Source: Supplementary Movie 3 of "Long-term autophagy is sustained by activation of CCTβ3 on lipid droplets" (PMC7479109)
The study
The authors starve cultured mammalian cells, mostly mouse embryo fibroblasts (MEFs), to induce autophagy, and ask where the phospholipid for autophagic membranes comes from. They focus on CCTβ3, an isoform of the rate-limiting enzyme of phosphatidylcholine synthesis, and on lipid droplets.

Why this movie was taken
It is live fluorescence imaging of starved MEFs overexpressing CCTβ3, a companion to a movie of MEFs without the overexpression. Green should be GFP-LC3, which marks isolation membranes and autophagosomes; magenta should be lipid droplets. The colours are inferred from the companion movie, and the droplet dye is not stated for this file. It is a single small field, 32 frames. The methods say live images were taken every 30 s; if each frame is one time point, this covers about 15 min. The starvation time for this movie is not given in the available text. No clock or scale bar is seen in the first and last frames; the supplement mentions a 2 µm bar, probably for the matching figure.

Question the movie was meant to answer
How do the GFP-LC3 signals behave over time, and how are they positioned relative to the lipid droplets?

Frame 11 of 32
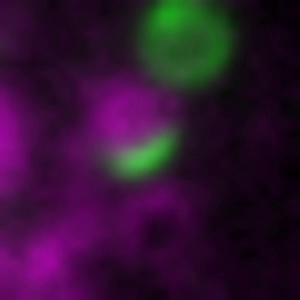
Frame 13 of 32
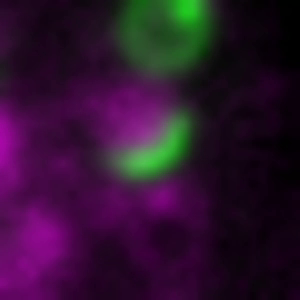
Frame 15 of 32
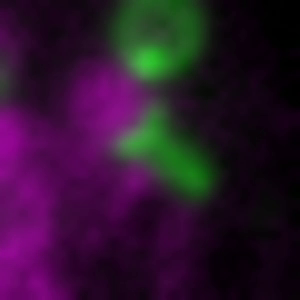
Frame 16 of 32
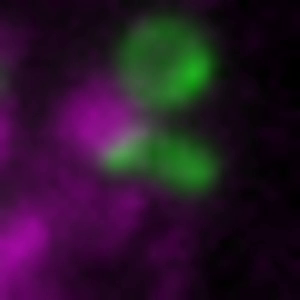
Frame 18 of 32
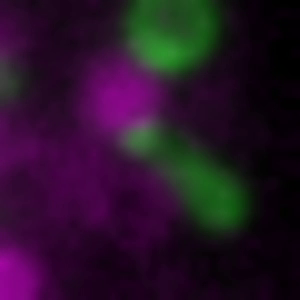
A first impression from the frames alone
The isolation membrane reverses its bend: it first cups the droplet, then curves away from it before rounding up. Seen: in frames 11-13 the hollow of the GFP-LC3 crescent faces and holds the droplet. After the fork, in frames 16-17 and clearly in 20-22 and 24, the long membrane bends the other way. Its hollow then faces away from the droplet, toward a roughly round dye-poor spot partly edged by lipid signal (frames 8-13 and 19-22). The ball of frame 26 forms with the droplet outside. Known: an isolation membrane encloses what lies on its concave side. Inference: the droplet-facing cup was not the final cup. The membrane may have used the droplet as a platform or lipid source, flipped, and closed on other cytoplasm, perhaps the dye-poor object. This would explain why the droplet was not engulfed and was missed in the notes, which describe bending without its side. A sheet turning in depth could give the same projections.

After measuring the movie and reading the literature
Autophagy membrane hugs droplet, then largely detaches
In the one event filmed, a growing autophagy membrane first curves around a presumed lipid droplet, then loses most of that contact, stretches into a wobbly rod and rounds up beside the droplet without swallowing it.

One event was filmed, in one plane, so whether the membrane truly reversed its bend in three dimensions cannot be tested here. Everything below rests on 1 of 1 event.

When starved cells make an autophagosome, a flat double membrane bends into a cup and closes around what lies in its hollow. The first reader saw a membrane cup a lipid droplet and then bend the other way. In projection this is partly right: in frames 9-14 the hollow faces the droplet at every usable threshold, and in frames 16, 17 and 22 the bend is opposite (pictures).

Much of the rest fails. Signs in frames 18-21, 23 and 24 depend on threshold. During elongation the droplet sits off the membrane's tip, so "away from the droplet" is weakly defined. Frame 25, just before the ball, bends weakly toward the droplet. The dye-poor spot is trackable in many of frames 8-24, but in frame 26 the comparable spot lies outside the ball; a slight dip inside the ball in frames 27-29 and uncertain identity after frame 24 leave enclosure unsupported, not excluded. The magenta is CCTβ3-mCherry, not a droplet dye.

What is seen is a simpler sequence. LC3 signal rises about threefold while the membrane lies along the droplet (frames 9-14). It then varies between 46 and 60 units, falling 23% and partly recovering, while the contact arc drops from 170 to 55-80 degrees and the object lengthens by 60-75%. The arc rises again to 105-115 degrees in frames 24-25, when the droplet swings alongside. Most LC3 gain thus precedes elongation in this event. That adhesion shapes the cup, and that release ends it, is inference. The paper's electron micrographs fit: membranes following the droplet surface (Supp Fig 6D) and one attached at an end with its pocket of cytoplasm outside the droplet (Fig 6f).

The strongest rival is that nothing reversed: the later object is wider and dimmer, so not the same edge-on sheet, and may be an elongated cup with a flared rim on the droplet, a standard phagophore shape (PMC10762205).

The source paper prints this event (Supp Fig 6B) as formation and elongation from droplets; the passages read do not describe the bend or contact loss. None of the four other movies shows a comparable event in sampled frames, and none is a fair test. What remains new is a measured time order in one event: a lead, not evidence for a cup that flips.

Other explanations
1) No reversal in 3D: an elongated cup, or a cup turning in depth, with mouth or rim on the droplet, seen side-on; about 33%. For: after frame 14 it is wider (about 46 v 30 px) and dimmer; the frame-15 Y resembles a flared rim; PMC10762205 reports elongated cups with outward-curving rims; Fig 6f pocket. Against: no hollow is resolved in the rod. Not testable without 3D.
2) A directed flip that takes the dye-poor object as cargo; about 5%. For: the spot lies in the second hollow in frames 20-24, and the ball interior is about 5 units darker than its surroundings in 27-29. Against: the comparable spot lies outside the ball in frame 26, and the last bend is not toward it.
3) Two overlapping LC3 structures at the fork; about 5%. Against: green total is smooth, 52, 57, 58, 59 in frames 13-16.
4) Imaging artefact; about 2%. The upper ball, fully in view, loses about 9-11% over frames 24-31 (63.5 to 56.5-58.0), too little to make a shape change; no duplicates or saturation.

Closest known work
Nearest, opened: PMC7479109 (source): the same event is printed and EM shows droplet-hugging membranes; left as new is only the measured time order (cup, contact loss, variable bend) in one event.
PMC10762205 (opened): GFP-LC3 MEFs and EM show elongated cups with outward-curving rims; can explain opposite curvatures without reversal; no droplet contact or change over time on one.
PMC9562894 (opened): precursors are curved, open flatter, then bend and close, so relaxation and re-bending are known; no droplet, no change of side.
PMC10243513 (opened): review; phagophore-droplet contacts, inconsistently seen.
PMC7782522 (opened): p62 gels as platforms; membrane directed toward the gel.
PMC9108453 (opened): cites Agudo-Canalejo 2021 on condensates wetting autophagosomal membranes. That paper could not be opened; from memory it treats bending toward droplet or cytosol, a lead only and a risk to novelty.

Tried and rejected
First curvature fit used a faulty droplet finder and gave wrong signs (e.g. frame 17); replaced by a check, with hand-seeded droplet centroids. Not supported: enclosure of the dye-poor spot; a lasting second bend up to closure. A tube and a flat disc of this length both roughly fit the final ball, so size does not discriminate (inference). My first draft said LC3 stayed within 20% and the control ball lost 12%; the numbers are -23% at worst and 9-11%. Absolute sizes were not used: the scale comes only from a figure bar.

